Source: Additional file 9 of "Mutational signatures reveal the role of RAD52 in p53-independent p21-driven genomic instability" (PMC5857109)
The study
The authors use human cells without working p53 in which p21 (WAF1/Cip1) can be switched on with doxycycline (Tet-ON). They ask how long-lasting p21 expression affects the way cells repair damaged DNA.

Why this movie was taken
It is the non-induced (Tet-OFF, p21 not switched on) condition, for comparison with cells in which p21 was induced for 96 h. The cells are non-cancerous cells from a Li-Fraumeni syndrome patient, transfected with YFP-Rad52, a fluorescent version of the DNA repair protein Rad52. The single grey channel shows this signal. A pulsed 355 nm UVA laser was used to damage DNA along an 8 µm line within the nucleus. The position of the line is not marked, and the text does not say exactly when the laser was fired relative to the clock. Widefield time-lapse, 300 frames; the printed clock runs from 0 to 897 s, about 3 s per frame. The scale bar length is not given.

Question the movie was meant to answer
Does the distribution of Rad52 in the nucleus change after laser damage when p21 is not induced, and if so where, when and for how long?

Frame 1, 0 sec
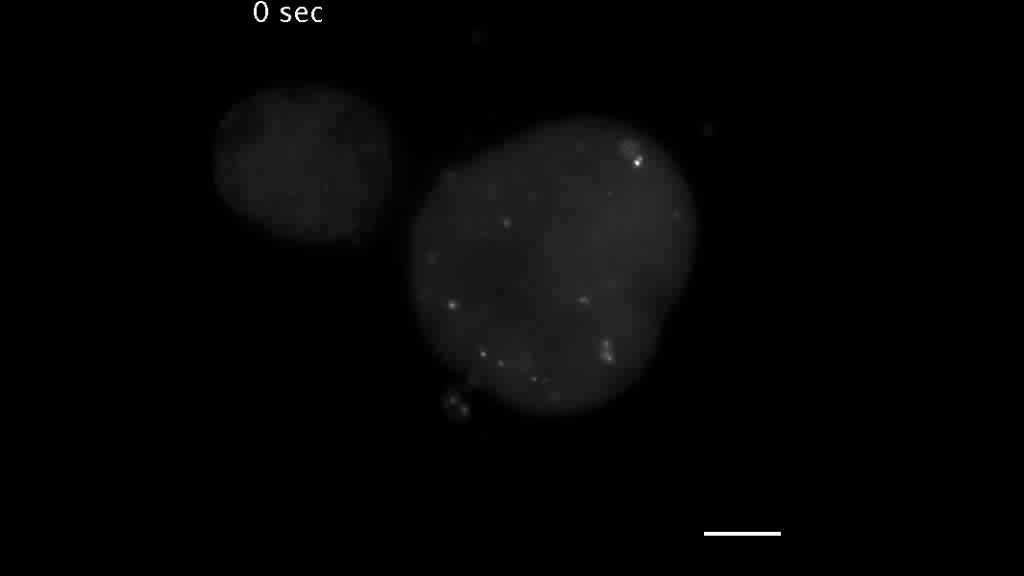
Most of the YFP-Rad52 is dissolved in the nucleoplasm, with a small share already gathered into foci, and nothing yet looks like a laser track. Two nuclei are in view. The larger holds roughly ten scattered foci, the brightest near its edge, while its smaller, dimmer neighbour has a patchy pool with almost no foci. The target is not marked, so either nucleus, or both, could be hit.

From other work, Rad52 forms rings that bind single-stranded DNA, particularly when RPA coats it, and pairs complementary strands. It acts in single-strand annealing and in break-induced replication at collapsed forks [PMC7140074]. After ion irradiation its foci take ten minutes or more to appear [PMC3408406], but at laser tracks a brief first wave can come within about a minute, followed by a slower one that needs resection [PMC10516656]. The mobile pool supplies molecules that can be captured at new damage, so the test is whether a line of Rad52 forms when p21 is off, and how long it lasts.

The existing foci probably mark spontaneous damage or replication stress, plausible in cells lacking p53, but clusters of overexpressed protein could look the same. A small body beside the large nucleus, containing two foci, may be a micronucleus; without a DNA stain this is a guess. Since the firing time is unknown, this frame may not be a true pre-damage baseline.

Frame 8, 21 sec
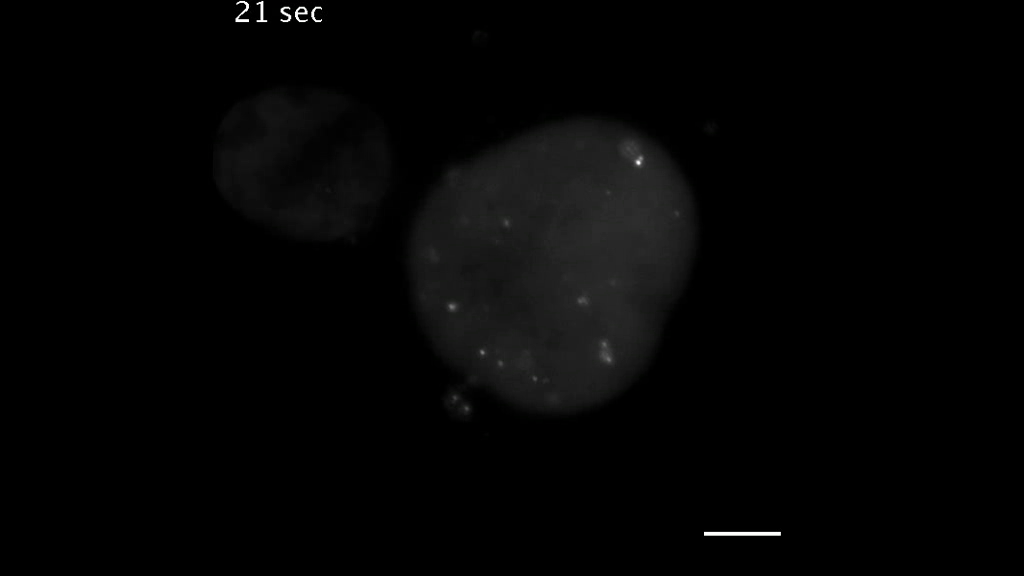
The laser has now almost certainly struck the smaller nucleus: between 15 and 18 s its YFP-Rad52 signal drops by about half and a darker diagonal band appears across it, while the larger nucleus keeps its pool and foci. The frames up to 15 s are therefore a true baseline for the smaller nucleus, and the larger one shows no sign of a hit so far.

The sudden loss most likely reflects photobleaching of YFP rather than Rad52 leaving or being degraded. Outside the band the nucleus also loses about a third of its signal. Mobile Rad52 passing through the beam could do this, but scattered or out-of-focus laser light is likelier here, because the band is refilling slowly: it rises only from about 15% to 20% of its earlier level between 18 and 21 s. Rad52 in this nucleus may therefore move slowly or be largely bound.

No Rad52 accumulates on the track within these few seconds. Later recruitment would have to brighten the band above the surrounding nucleoplasm; refilling to the same level would show only diffusion.

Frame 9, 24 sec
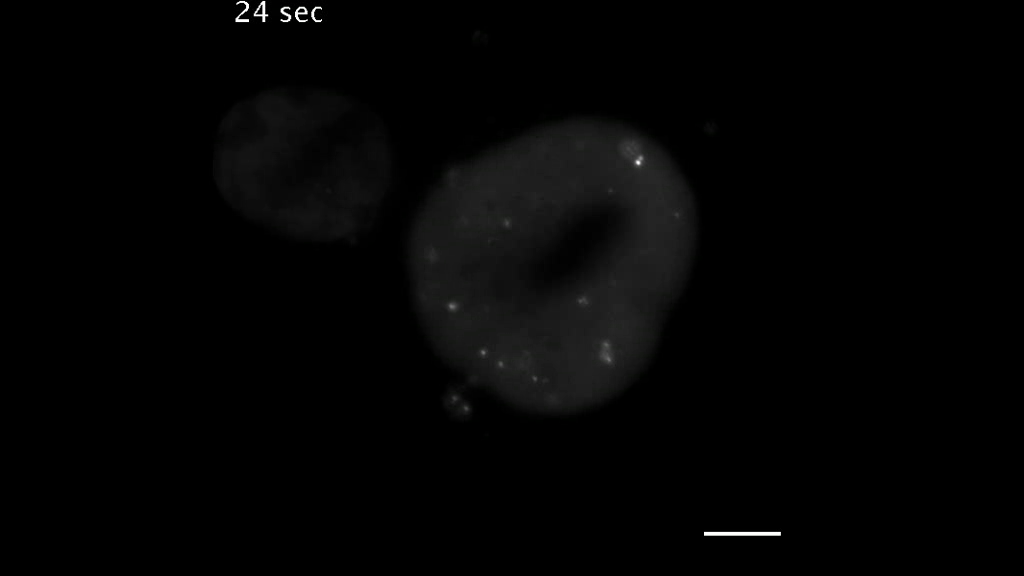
The laser has now struck the larger nucleus as well. Between 21 and 24 s its YFP-Rad52 pool is lost along a diagonal band through the middle, so this nucleus is a second target. Its frames up to 21 s are its own pre-damage baseline, and the two nuclei were evidently hit about 6 s apart.

As in the neighbour, the loss is too abrupt for degradation or directed export and most likely reflects bleaching. The band has soft edges and the nucleoplasm beside it is dimmer too, probably because mobile Rad52 is already mixing across the boundary, although out-of-focus laser light would also blur it. The main foci lie outside the band and persist in place, so the pre-existing assemblies have not dispersed to supply the new damage.

Neither nucleus shows Rad52 gathering on its track yet. Six seconds after its hit, the smaller one's band has regained little and is still clearly darker than the rest of that nucleus.

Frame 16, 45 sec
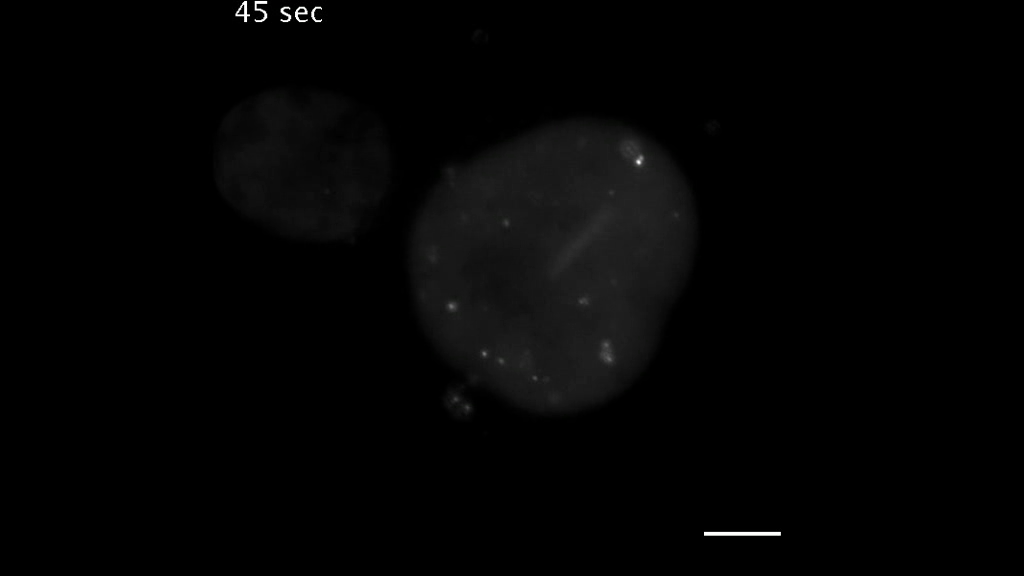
The larger nucleus is now capturing Rad52 at its laser damage. Mobile YFP-Rad52 first refills most of the bleached band within 3 to 6 s of the hit, as expected for freely diffusing protein. By 33 s, about 9 s after the hit, a thin line stands out above the adjacent nucleoplasm, and it strengthens to about 40% above it by 45 s. Diffusion alone could only level the signal, so Rad52 must be binding there. The line is much narrower than the bleached band, consistent with binding confined to the damaged chromatin.

Binding this fast is unlikely to wait for extensive resection. In other human cells, a first Rad52 wave within about a minute at laser tracks needs transcription but not the resection nuclease EXO1 [PMC10516656], so R-loops at broken genes are one candidate. PARP1-made poly(ADP-ribose) or short single-stranded stretches in the dense damage are others; this movie cannot separate them.

The older foci remain in place, so the soluble pool is the likelier supply. The smaller nucleus, hit earlier, shows no line, and its band is still only about half refilled relative to the rest. Its Rad52 seems less mobile, which could itself limit capture; a low labelled pool or a different cell-cycle state could also matter.

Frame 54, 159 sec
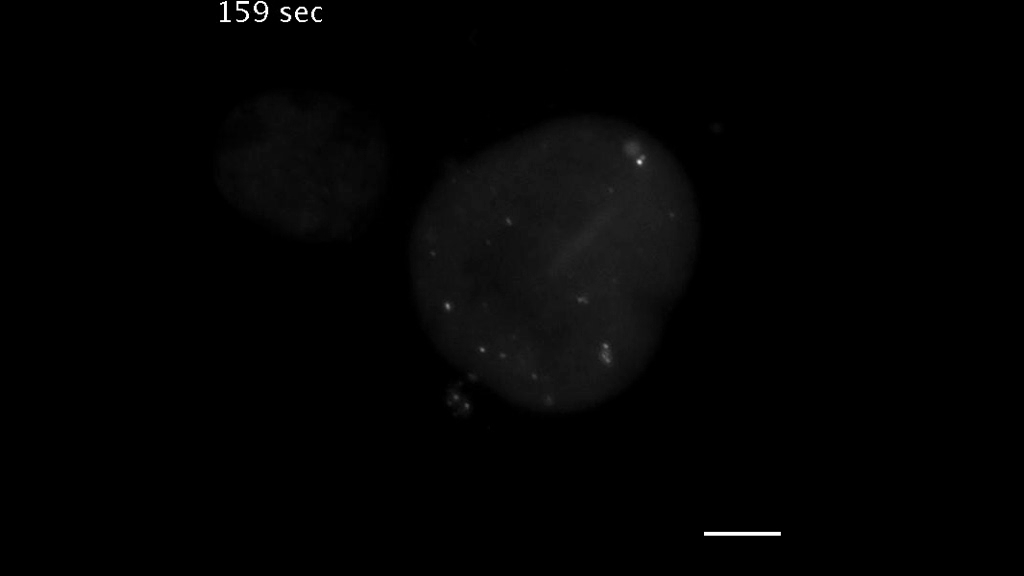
The larger nucleus is now losing Rad52 from its laser track, so the first wave of recruitment is at least partly transient. The line is strongest from about 50 to 80 s, then fades gradually. By 159 s it has lost roughly a quarter of its contrast with the nucleoplasm but is still plainly there. Imaging bleaches bound and free YFP-Rad52 alike, so the falling contrast suggests that release now outpaces capture. A focus jump near 57 to 60 s does not explain it, because the line keeps its strength through the jump and fades only afterwards.

The line also becomes slightly wider and softer-edged as it fades, perhaps because damaged chromatin is loosening and spreading. In other cells the first Rad52 wave is also brief [PMC10516656], and poly(ADP-ribose) has a half-life of about 5 min [PMC6908255]. A rise and fall this quick fits such short-lived binding better than Rad52 loading onto steadily lengthening resected DNA, but this movie does not test it.

The older foci persist beside the fading track, so their Rad52 is held more stably or replaced continually. The smaller nucleus still shows no line.

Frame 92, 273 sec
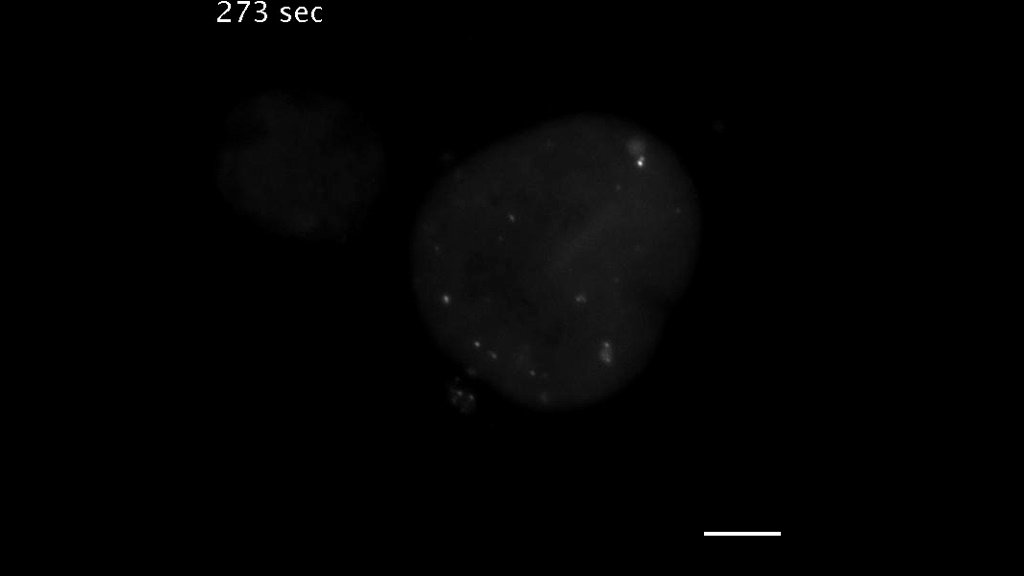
The larger nucleus has stopped losing Rad52 from its laser track while still holding a substantial share, and no second wave has begun. The fade continues to about 200 s without a sharp step, then levels off, leaving a broad, soft streak through 273 s, about four minutes after the hit, with about two thirds of its peak contrast against the nucleoplasm. Part of the captured Rad52 therefore leaves quickly, while the rest is bound more firmly or is replaced as fast as it leaves. The whole nucleus also dims steadily, probably through imaging bleaching, which lowers the track's absolute brightness.

No new foci form along the streak. If resection is exposing single-stranded DNA there, it is not yet adding enough Rad52 to see, which is still compatible with slower loading later.

The older foci persist, so release is specific to the track. Those on the left and lower side shift slightly upward, and some upper ones to the right, probably through slight nuclear turning and deformation rather than independent travel toward the damage. The smaller nucleus still shows no line.

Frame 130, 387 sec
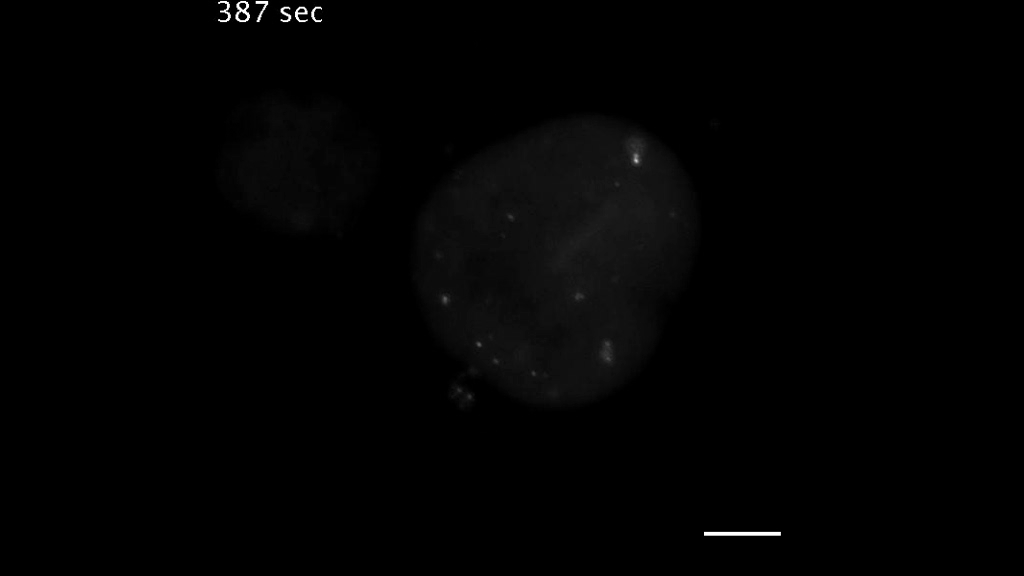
The larger nucleus is holding a lasting share of Rad52 on its laser track. The diagonal streak remains visible from 273 to 387 s, about six minutes after the hit, with no further loss; against the slowly dimming nucleoplasm its contrast even edges up. The early release has given way to a plateau.

A mixed bound population would explain this, with part of the Rad52 leaving as early damage signals fall while another fraction stays or is continually replaced. New loading on resected DNA could also be offsetting release and bleaching, but near-steady fluorescence cannot separate retention from exchange. The streak remains diffuse, without new foci, so no focal second wave is visible.

The older foci persist with small shifts. The brightest now resolves as a close pair, but it already had a faint companion, so reorientation or focus is likelier than division of a repair site. The smaller nucleus still shows no line.

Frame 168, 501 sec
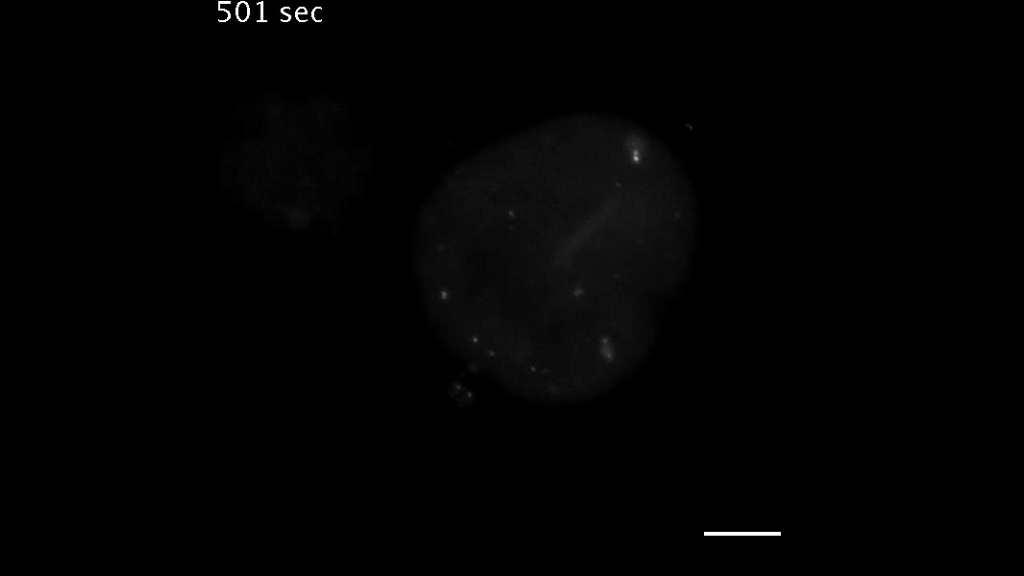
The larger nucleus now appears to be gathering Rad52 on its laser track again, in a slow second phase. The streak is still diffuse near 400 s but becomes gradually more distinct, and by 501 s, about eight minutes after the hit, it is a narrower, continuous line standing clearer of the nucleoplasm. Some of the older foci soften over the same minutes, so a slow focal drift toward the depth of the track probably sharpens the line. However, Rad52 summed across the track's width, which depends less on focus, rises by nearly a tenth while the nucleus as a whole dims by about 14%. Retention alone would not do that, so a modest net gain is likely.

This timing suits Rad52 loading onto RPA-coated single-stranded DNA as resection exposes it. In other human cells a slow second Rad52 wave at laser tracks depends on EXO1 resection [PMC10516656], though resection is not visible here. Recompaction of loosened chromatin could also sharpen the line by concentrating Rad52 already bound.

The older foci persist without moving to the track, so the soluble pool remains the likelier supply. The smaller nucleus still shows no line.

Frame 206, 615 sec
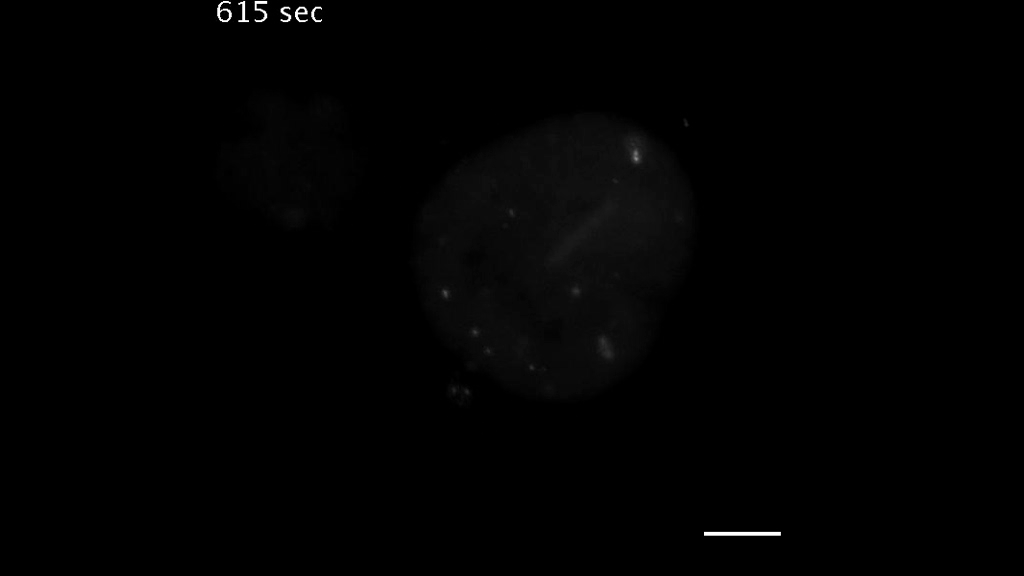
The larger nucleus keeps loading, or at least holding, Rad52 on its laser track, which supports the slow second phase. The line becomes modestly clearer by about 558 s and stays clear through 615 s, nearly ten minutes after the hit. Its Rad52 summed across the track rises by about another tenth while the surrounding nucleoplasm dims, so loss of the free pool alone does not explain the contrast. A slow change of focal depth still adds to it, because the brightest and the elongated foci blur as the line clears.

The Rad52 remains continuous along the track, without resolved foci. Many closely spaced damage sites, each holding a little Rad52 on newly exposed single-stranded DNA, would probably blur into such a line. Slow chromatin recompaction remains possible, though focus alone could give the narrower look.

Most older foci persist with only small shifts, and the elongated one low in the nucleus loses its distinct upper spot, more likely through focus than through release. The smaller nucleus keeps dimming and shows no line.

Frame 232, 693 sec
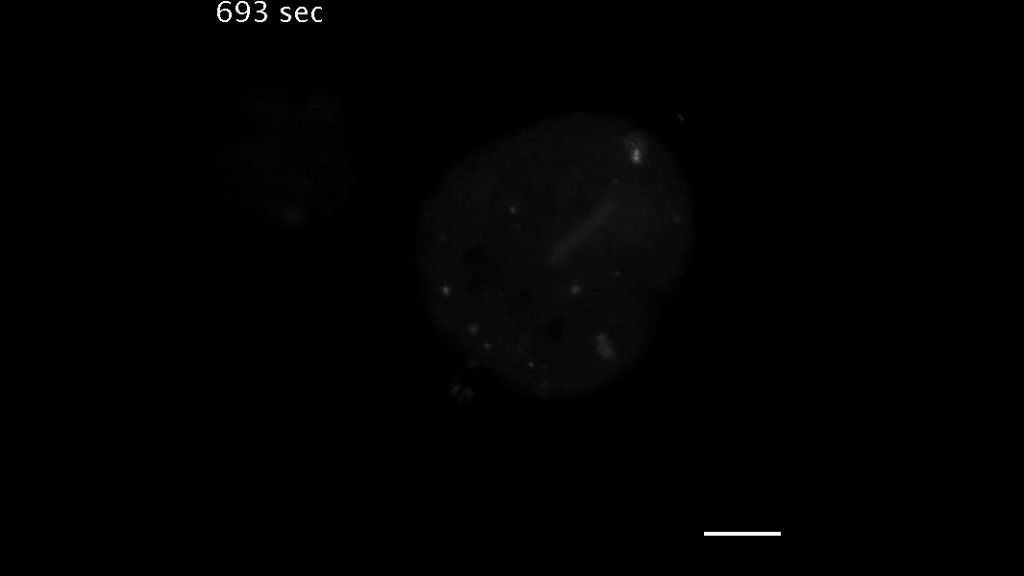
The larger nucleus is keeping Rad52 on its laser track about 11 minutes after the hit, and the second phase now looks closer to a steady hold than a rapid build-up. The line stays continuous and about as wide as at 615 s, and its Rad52 rises by less than a tenth by 693 s. Because the nucleus as a whole dims over the same interval, capture probably still slightly exceeds the combined loss from release and bleaching. Without a fresh bleaching test, exchange and firm retention look the same.

The track still does not break into foci, so Rad52 remains spread over many damage sites rather than concentrated at a few visible repair centres.

Older foci persist; those on the left drift slightly upward, and several become softer while the line stays crisp. The focal plane has therefore probably moved away from the foci and closer to the track, and the line's crispness says little about chromatin compaction. The smaller nucleus, now barely above background, still shows no line, though its signal is too low for this late absence to mean much.

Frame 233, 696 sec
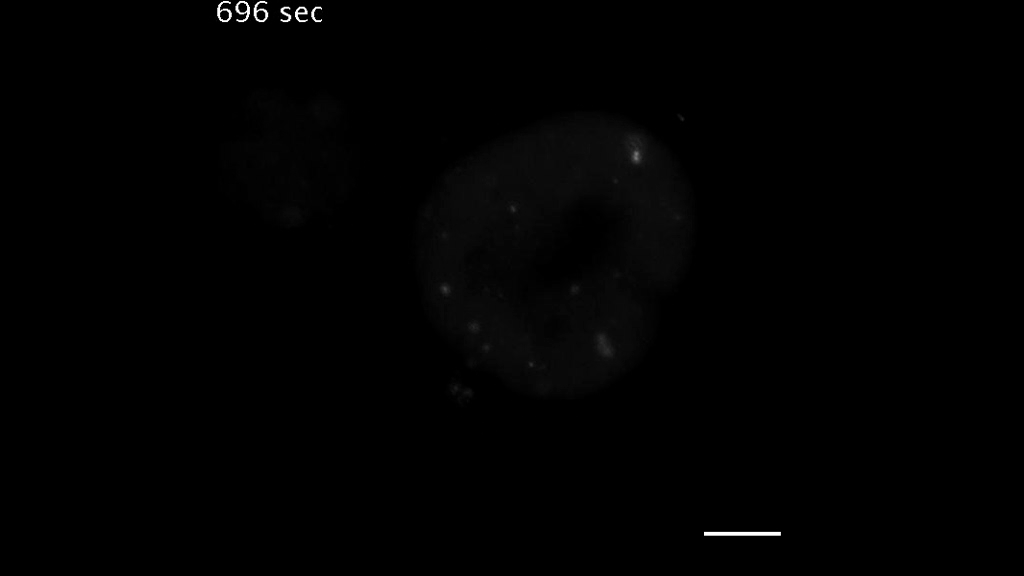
The larger nucleus has almost certainly been struck again by the laser, this time slightly beside its existing damage track. Between 693 and 696 s the YFP-Rad52 line vanishes and a broad dark band with soft edges, running in the same diagonal direction, takes its place. The band is centred on the same place in the field as the first one, but the nucleus and its track have since drifted sideways by about half the track's width, so any new damage should lie along the track's flank. Nothing in the preceding frames hints at dissociation. Release alone would also return Rad52 to the local pool and leave the track level with the nucleoplasm, not darker than it, so bleaching of both bound and free protein is the best reading. Rad52 itself is probably still on the DNA, unseen.

This is a bleaching test, but an imperfect one. If the line returns above the nucleoplasm, unbleached Rad52 is binding there, either by exchange at old sites or, if this was another UVA pulse, by capture at fresh breaks; signal shifted toward the beam's path would favour fresh breaks. A band that only levels out would show diffusion around stably held, bleached Rad52.

The older foci outside the band persist, and the smaller nucleus shows no comparable new loss.

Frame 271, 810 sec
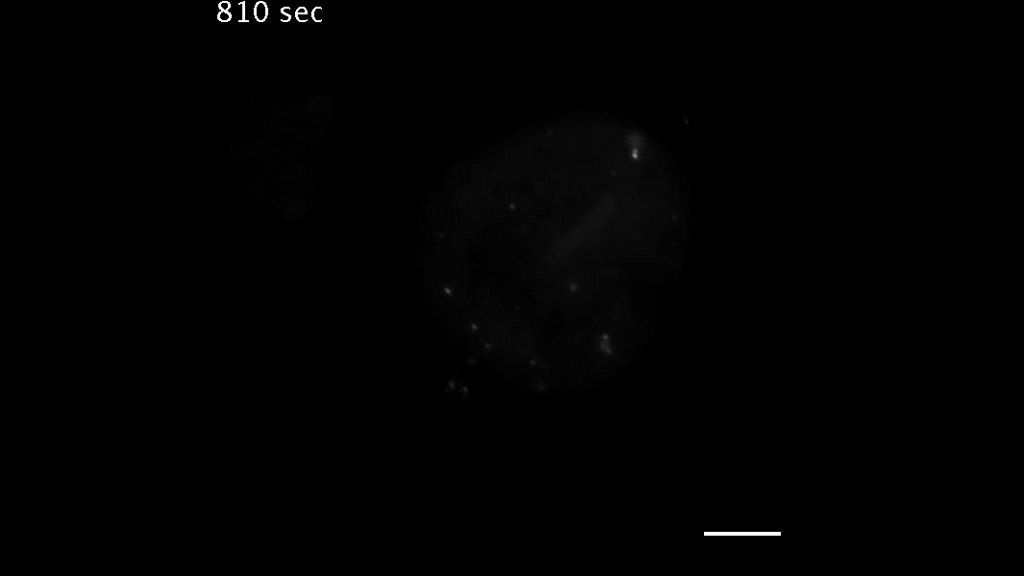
The larger nucleus is gathering Rad52 at fresh damage as well as putting unbleached Rad52 back onto its older track. A faint line stands above the nucleoplasm again by 705 to 708 s, 9 to 12 s after the second strike and about as quickly as after the first, then strengthens to about 750 s and largely holds to 810 s.

The signal returns broader, with its centre displaced toward the path of the second beam. The flank facing the beam, about half as strong as the opposite flank before the strike, matches it from about 708 to 741 s. Diffusion, exchange on the old track alone, or deeper bleaching under the beam would not produce this, so the strike probably made fresh breaks that captured Rad52. By about 800 s the balance has moved back toward the older track, as expected if the fresh capture is again transient while the older track goes on refilling by exchange or new loading. The two lines overlap too much to separate cleanly.

The older foci sharpen together after 696 s, so a focus change also broadens the track. The elongated low focus shows its upper spot again, which confirms that its earlier blur was focus or orientation, not release. The smaller nucleus still shows no line.

